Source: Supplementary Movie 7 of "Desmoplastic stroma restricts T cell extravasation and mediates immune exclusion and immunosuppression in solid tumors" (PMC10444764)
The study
The authors treat mice bearing pancreatic tumours (4662 mouse cells under the skin) with CAR T cells, T cells engineered to attack a chosen target. FAP-CAR T cells target fibroblast activation protein, found on a subset of the tumour's fibroblasts. Live tumour slices (500 µm) are filmed by two-photon microscopy soon after harvest.

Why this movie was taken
It appears to belong to the early series, with slices taken 6, 12 or 18 h after FAP-CAR T cells were injected into a vein; which time is not stated. In that series T cells carry EGFP, tumour cells mCerulean, stromal cells are labelled with PE-anti-CD90.2 and vessels with AF647-anti-CD31. The frames show green, red and cyan-blue; no colour key is given. Green is probably the T cells and cyan-blue probably tumour cells; whether red is stroma or vessels is unsure. Single panel, a projected z-stack. The clock runs from 0 to about 2 h 9 min in 18 frames. Scale bar 20 µm.

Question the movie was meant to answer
How do FAP-CAR T cells behave over about two hours relative to the labelled cells around them?

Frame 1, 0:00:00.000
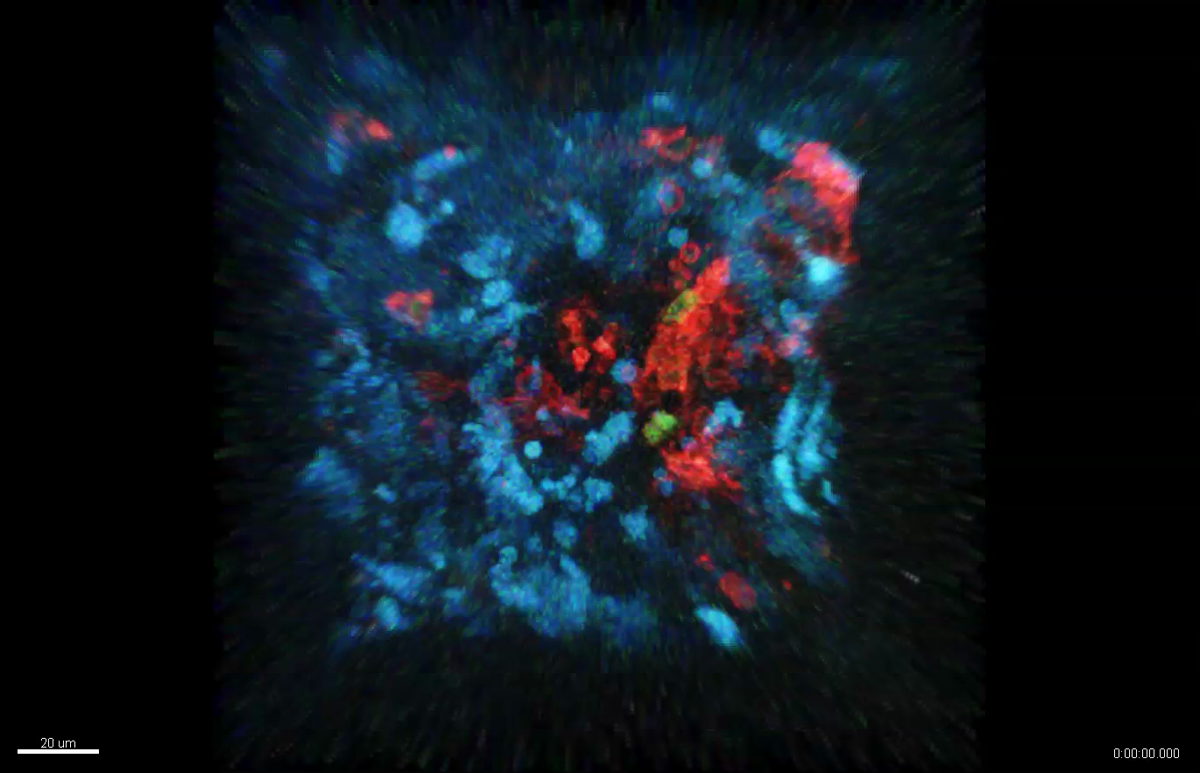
This is a living slice of pancreatic tumour in which engineered T cells meet fibroblasts and cancer cells. FAP-CAR T cells carry a receptor that recognises FAP on a subset of fibroblasts, so their intended targets are stromal cells rather than cancer cells. In this kind of tumour, fibroblasts build a matrix that hinders T cells. A T cell normally crawls until its receptor engages antigen, then slows, rounds up, forms a synapse and delivers perforin and granzymes. Filming tests whether these cells patrol, dock or kill.

At the start, T cells are sparse. Two probable EGFP-positive cells, each roughly 8–10 µm across, sit at the antibody-labelled compartment: one is stretched along an elongated labelled structure, as in crawling or adhesion, and the other is compact and lobed in the gap between two labelled masses. Whether they touch is uncertain in a projection. If that label is CD90, these masses are probably fibroblasts, and the small ring-stained cells could be lymphocytes, which also carry CD90; if CD31, the elongated structure would be a vessel and the first T cell might be in or leaving it. Presumed mCerulean tumour cells surround this region in clumps and small round bodies, some perhaps already dying or damaged by slicing. A still frame cannot show motility or killing.

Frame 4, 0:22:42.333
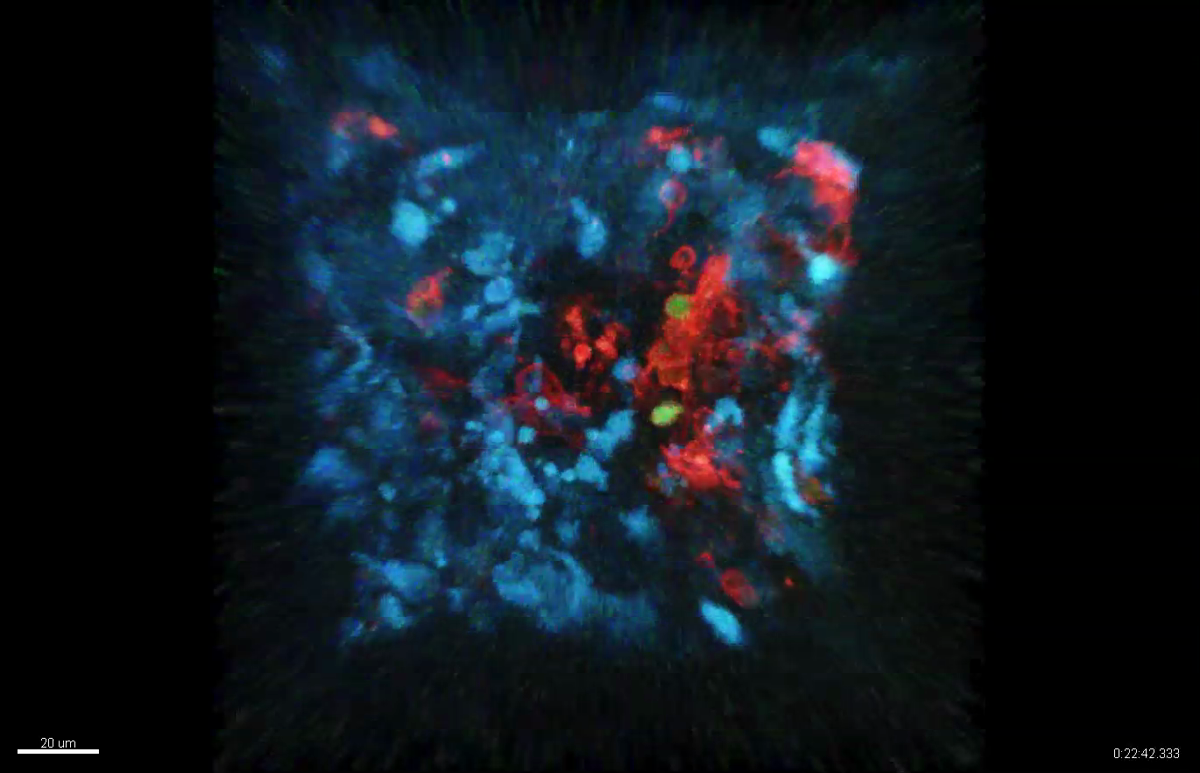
Both clear T cells hold their neighbourhood, behaving more like arrested, antigen-engaged cells than patrolling ones. The upper one draws in its stretched body and rounds up at almost the same spot on the labelled structure. The lower one, lobed at first, tightens into a brighter oval and shifts only about 3 µm toward that structure's near end, leaving a gap of about 5 µm. Rounding in place fits CAR engagement of FAP for the upper cell, but T cells in tumour stroma can also be slow without a known target: resident CD8 cells in human tumour slices averaged about 3–4 µm/min there and faster among tumour cells (PMC4600956). Confinement could look similar, and the 7.5-min sampling could hide brief excursions.

Other cells in the slice do travel. A mixed-signal cell, with antibody staining and EGFP-like signal, arrives beside a group of elongated tumour cells, moves about 9 µm in 7.5 min and then stops in the cleft between them, so it is probably a T cell entering a tumour-cell cluster. A second mixed-signal cell on the other side of the field changes shape and shifts about 5 µm out and back, and a ring-stained cell above the two bright T cells grows a thin tail, like a trailing uropod or a tether. These fit CD90, which T cells carry, without excluding CD31. The labelled masses beside the T cells remain intact, so no killing is evident yet.

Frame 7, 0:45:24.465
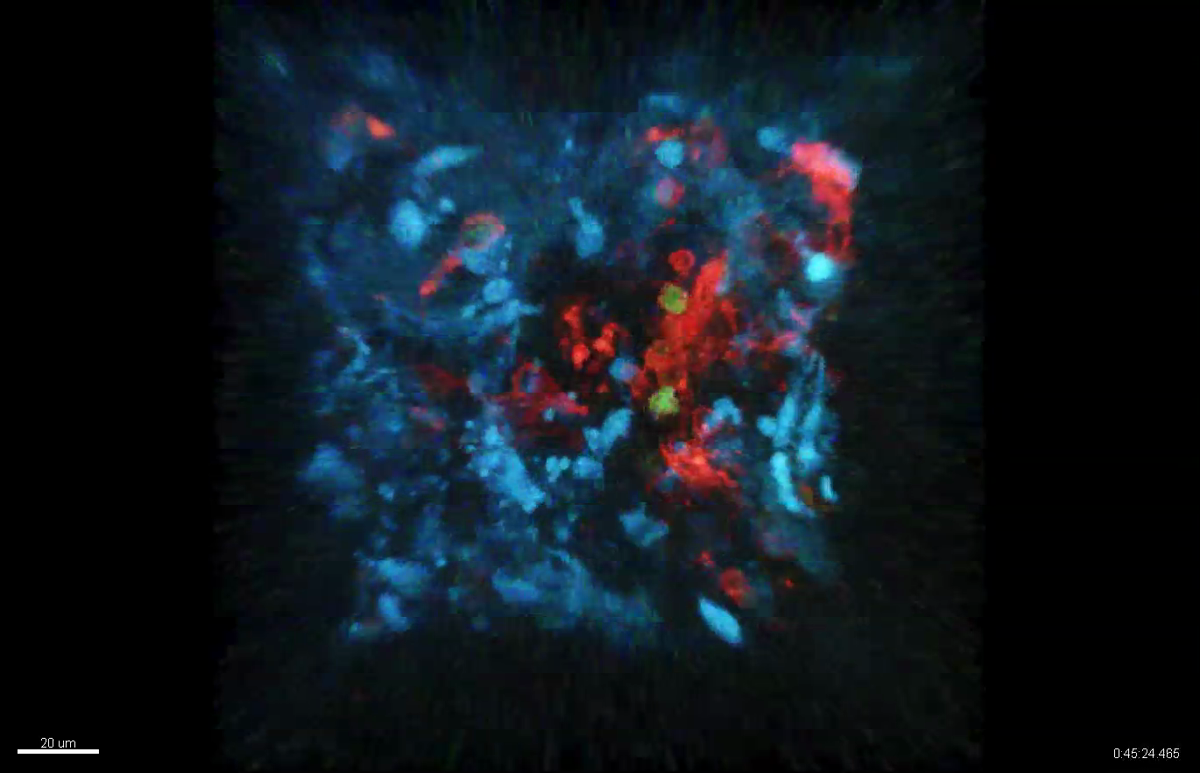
The lower T cell now reaches the labelled structure, while dimmer cells crawl elsewhere in the tissue. It turns ragged, notched, then lobed, and in the last 7.5 min closes the remaining gap of about 4 µm, so its lobes meet the structure's near end in projection. That is what a T cell probing toward a target would do, although contact in depth and FAP itself are not shown. The upper T cell shifts only about 2 µm beside the structure.

One mixed-signal cell (antibody-stained rim, faint EGFP-like interior) stays near its site and rounds up, then in the last 7.5 min its body appears about 19 µm away among presumed tumour cells, a long thin tail reaching back to its old position. That pace, about 2.5 µm/min at least, and the anchored tail fit amoeboid lymphocyte crawling, though a second cell entering the volume is possible. The mixed-signal cell in the tumour-cell cleft thins to a faint stained strand wedged between two elongated tumour cells, then is bright again at the cleft's mouth, as if pushing a process into a tight gap and withdrawing it.

Motile, surface-stained cells do not settle the label: CD90 is abundant on mouse T cells (PMC6265317), but leukocytes can carry CD31 too (PMC3378580). They do make a generally unhealthy slice a weaker explanation for the slow bright cells. The adjacent labelled masses stay intact, so killing is still not evident.

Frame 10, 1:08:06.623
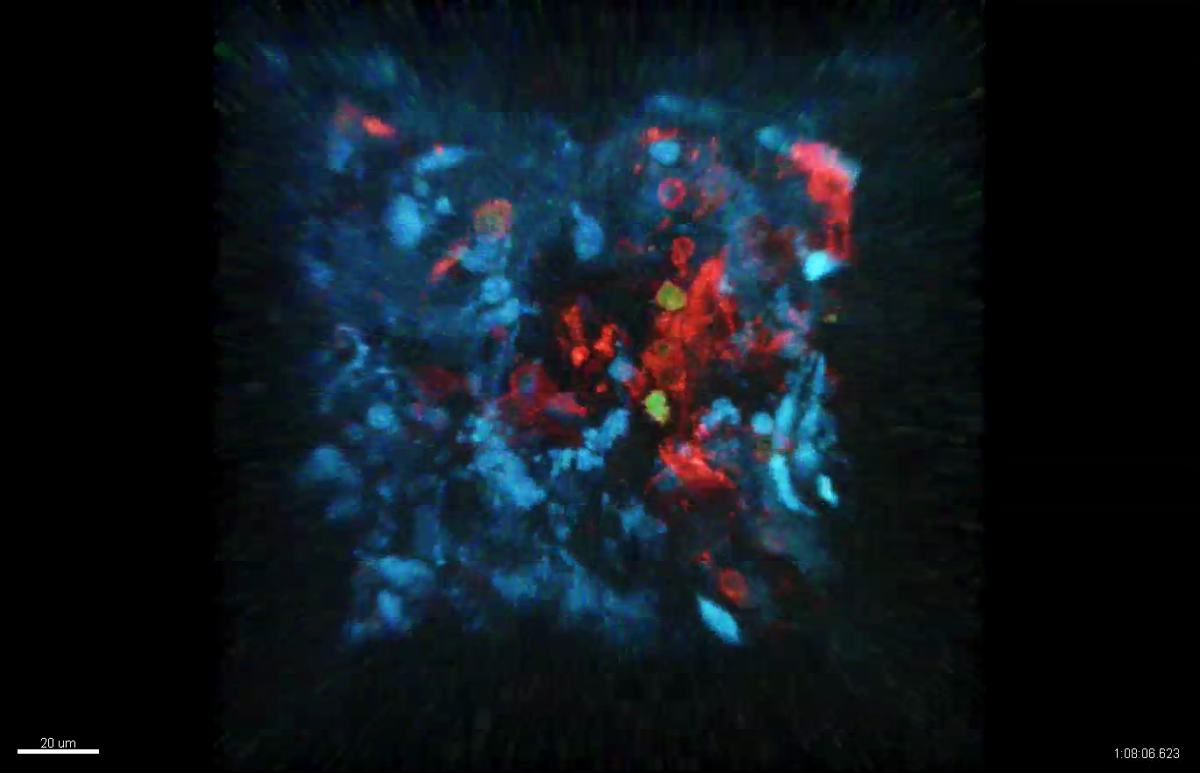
The two bright, probable CAR T cells stay anchored but active, which suggests held contacts with ongoing cytoskeletal remodelling. The upper one flattens, then domes up again on the same spot beside the labelled structure. The lower one elongates and becomes notched, sliding under 2 µm sideways while its near edge stays within about 1 µm of the structure's end, so the contact it reached earlier is being kept. CAR–FAP engagement could hold them this way, as could adhesion to stroma or matrix confinement.

The earlier crawler now brakes: its body moves only about 5 µm in 23 min and rounds up, while the tail shortens and looks separated from it. It may have retracted its uropod, shed a membrane strand or lain beside a separate process. Meanwhile the mixed-signal cell in the tumour-cell cleft probably squeezes through: its signal moves about 14 µm in 7.5 min to cross between the elongated tumour cells, then slows at their other side, though its identity between frames is uncertain. This resembles stop-and-go lymphocyte migration inside a tumour-cell cluster. The labelled masses beside the bright T cells persist, so stromal killing is still not evident.

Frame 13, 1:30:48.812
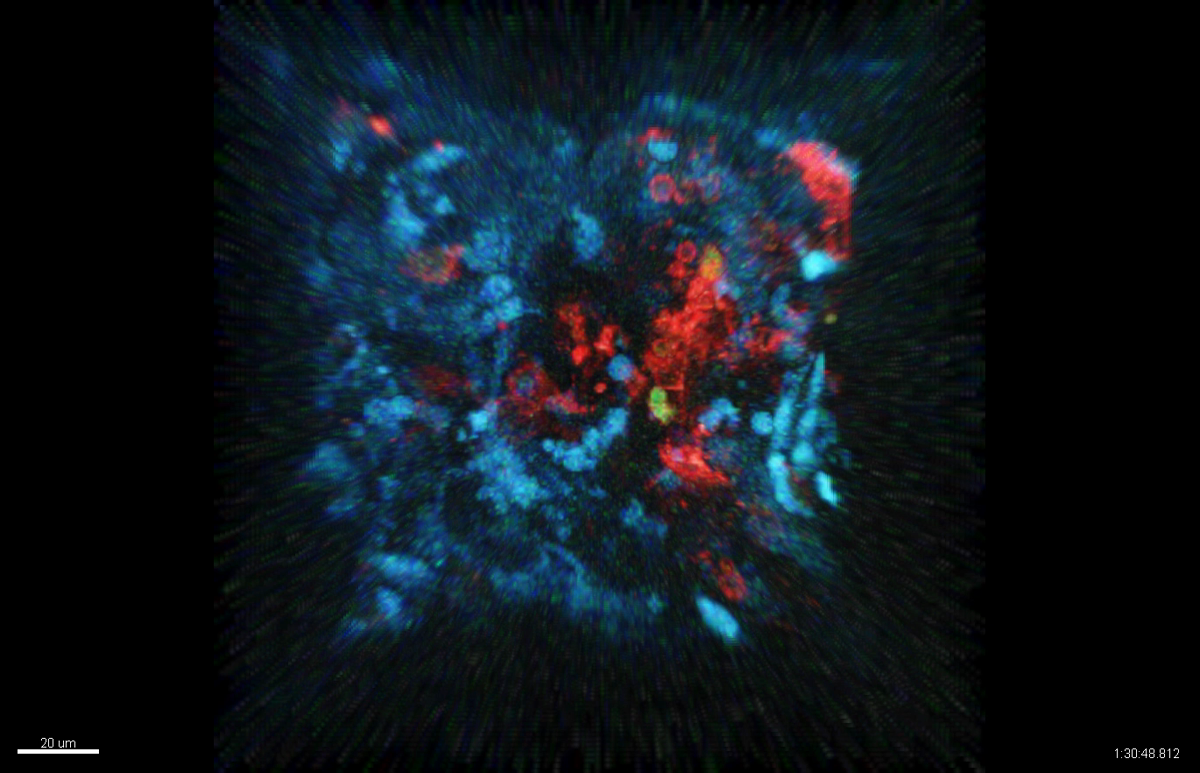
One of the anchored T cells lets go, so its arrest was reversible rather than a permanent trap. The upper probable CAR T cell slides about 5 µm onto the labelled structure, pauses, then moves about 9 µm to its far end. Its EGFP signal turns mixed as soon as it lies over the antibody-labelled structure, so overlap probably explains much of that. It may be crawling along a fibroblast, as in serial scanning, but if the label is CD31, movement along or inside a vessel fits too. The structure starts to narrow where the cell has just crossed, which could be stroma pulled or pressed aside, early retraction, or a labelled neighbour moving. The lower T cell stays against the structure's near end and stretches into two lobes, as in a longer-held contact or local confinement.

The mixed-signal crawler resumes: it moves about 10 µm away as its strand lengthens again, then reverses and covers nearly 30 µm in 15 min. The strand vanishes, leaving a stained patch at its new rear, which makes a still-attached, retracted uropod or tether likelier than a shed strand. Such forward-and-back migration is known for CD8 T cells under physical constraint in tumour slices (PMC4600956). A smooth oval tumour cell near its route becomes notched before it returns; injury, deformation or shift in depth could each cause this. No labelled mass breaks up, so no stromal killing is visible.

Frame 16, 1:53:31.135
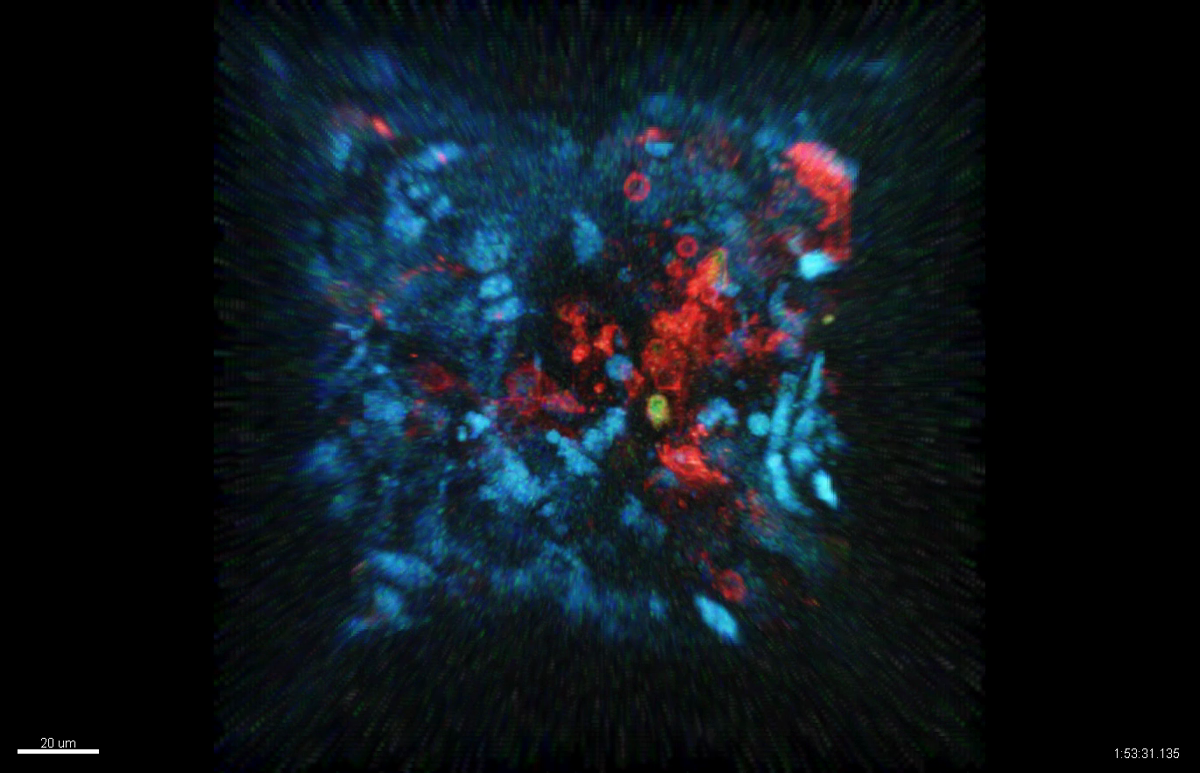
Bright, probable CAR T cells are again arrested at the labelled compartment, while dimmer cells keep migrating. The upper one, after its slide, holds the far end of the labelled structure and only narrows and spreads there, so its release was brief relocation followed by renewed adhesion, as it would be if it found more FAP. Below it the structure keeps narrowing where the cell crossed earlier, to about half its former width, leaving a waist between the tip and the main mass. Stroma here is therefore being reshaped, by pulling, retraction or early injury, or by a labelled cell moving away. The lower T cell draws its two lobes into a compact oval about 2 µm from its previous place; its EGFP body backs off the structure's edge by about 2 µm, after roughly an hour of near-contact, although its stained rim may still reach.

The mixed-signal crawler covers about 15 µm in 7.5 min, then slows, and finally its body becomes hard to make out, perhaps because it left the volume. A thin antibody-stained strand again stretches back toward its former site, supporting a trailing uropod or tether. Another ring-stained cell with a dim interior appears briefly beside the upper T cell, possibly a passing lymphocyte or overlap in depth. A round ring-stained cell higher up drifts about 6 µm. No labelled mass fragments, so prolonged residence has not produced clear stromal killing.

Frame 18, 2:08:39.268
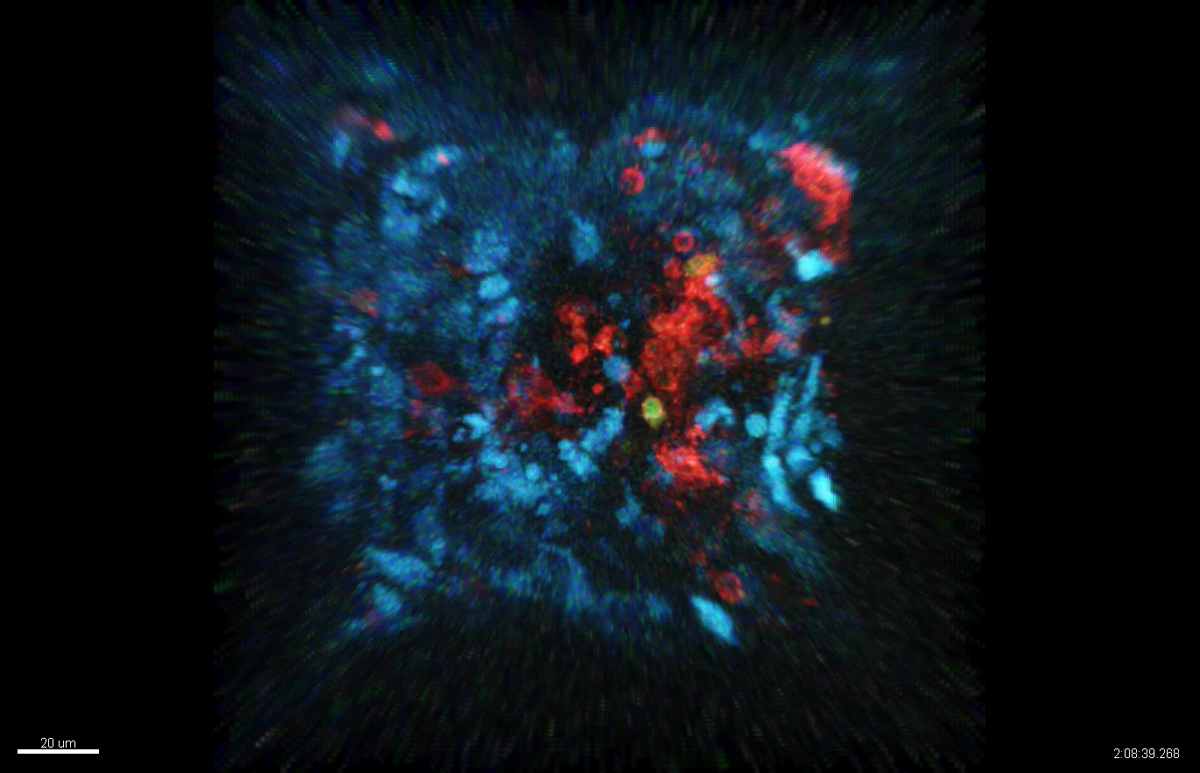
The two bright, probable CAR T cells end the movie still resident at the labelled compartment, one probing locally and one holding its place. After staying near the far tip, the upper cell turns broadside across it over the last 7.5 min and shifts about 4 µm toward small antibody-stained cells. Its EGFP is still mixed with antibody signal, as it has been since it moved onto the structure, so overlap in depth could explain that as well as a shared or repositioned contact. The lower cell rounds further with a small protrusion and moves no more than about 1 µm, consistent with a contact-arrested cell or confinement, although its EGFP body stops about 2–3 µm short of the structure's edge. It keeps a mixed-signal rim, which may be its own surface CD90.

The crawler's strand fades and only a dim stained patch remains near its path, so it probably retracted or left the volume. The waist in the upper structure persists, so the stroma has changed shape where a T cell crossed, but the main mass and the neighbouring mass remain. Two hours show residence with occasional relocation and no clear stromal killing. That is not surprising for two cells: in mouse liver tumours one cytotoxic T cell killed only about 1.2 tumour cells per day (PMC7681101). Sublethal injury cannot be excluded without a death reporter.

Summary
FAP-CAR T cells recognise FAP on a subset of fibroblasts, so antigen contact should make a crawling T cell stop, round up and form a synapse. Here, two bright, probably EGFP-positive T cells lie at the antibody-labelled compartment, which is probably CD90-positive stroma. From 0:00 to 0:23 the upper cell rounds up in place, then holds that site beyond 1:08. It slides along the structure by 1:31, adheres at the far end and turns across it at 2:09. The lower cell starts about 6 µm from the structure, reaches its near end by 0:45, stays against it while constantly reshaping until about 1:38, then rounds and draws back about 2 µm.

Dimmer mixed-signal cells, probably lymphocytes and perhaps CAR T cells, migrate among presumed tumour cells. One jumps about 19 µm by 0:45, pauses by 1:08, reverses by 1:31 and is lost around 1:54. Another enters a cluster of elongated tumour cells by 0:15 and probably crosses it by 0:53. Their movement shows that the slice supports motility. The upper labelled structure narrows where the T cell crossed it, but no contacted cell clearly dies.

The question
Partly answered. The bright, probable CAR T cells approach or stay at the labelled compartment rather than patrolling the tumour cells: the upper holds from 0:00 to 1:08, the lower arrives at 0:45, the upper relocates between 1:08 and 1:31, and both remain near the structure at 2:09. The dimmer cells do move among tumour cells. This fits the authors' caption of T cells penetrating the tumour and moving to targeted cells. Arrest fits CAR–FAP engagement, and antigen also slows cytotoxic T cells in liver tumours (PMC7681101). But FAP is not labelled, matrix confinement could hold the cells, and T cells in tumour stroma can be slow anyway (PMC4600956). Two cells in a projection cannot establish a preference or true contact, and the colour assignment remains inferred. Killing is not shown: there is no death reporter, and killing could occur earlier, later or elsewhere.

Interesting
1. *Mixed signal on bright T cells.* The upper cell looks mixed at 0:00, and strongly so from 1:16, when it lies over the labelled structure, and greener when beside it, so overlap probably explains most of that. The lower cell gains a clearer antibody-stained rim from about 1:31 in the open gap. Its EGFP core falls only slightly, so bleaching alone is unlikely. Its own CD90 or membrane stripped from targets (trogocytosis) could explain it. In the companion Movie 8 some EGFP cells have a strong rim and one has little, so the stain varies between cells. Confidence is low. Congenic CD90.1 T cells, which anti-CD90.2 does not bind, would separate these.

2. *Two motility states.* Bright cells stay while dim, surface-stained cells crawl, one with a long, extending and retracting tail and another wedged between tumour cells. They may be low-expressing or deeper CAR T cells, or endogenous lymphocytes. The movement is fairly certain, the identity is not. Congenic markers, a CAR stain and faster 3D tracking, with non-targeting CAR controls, would test this.

3. *A waist in the labelled structure.* From 1:16 to 1:53 the structure narrows to about half its width, just where the upper T cell crossed, and stays so to 2:09. The tip is not measurably shorter. The narrowing is fairly certain; its cause is not: pulling by the T cell, stromal retraction, early injury or movement of a labelled cell are all possible. A caspase or calcium reporter in fibroblasts, with perforin-deficient CAR T cells, would distinguish them.

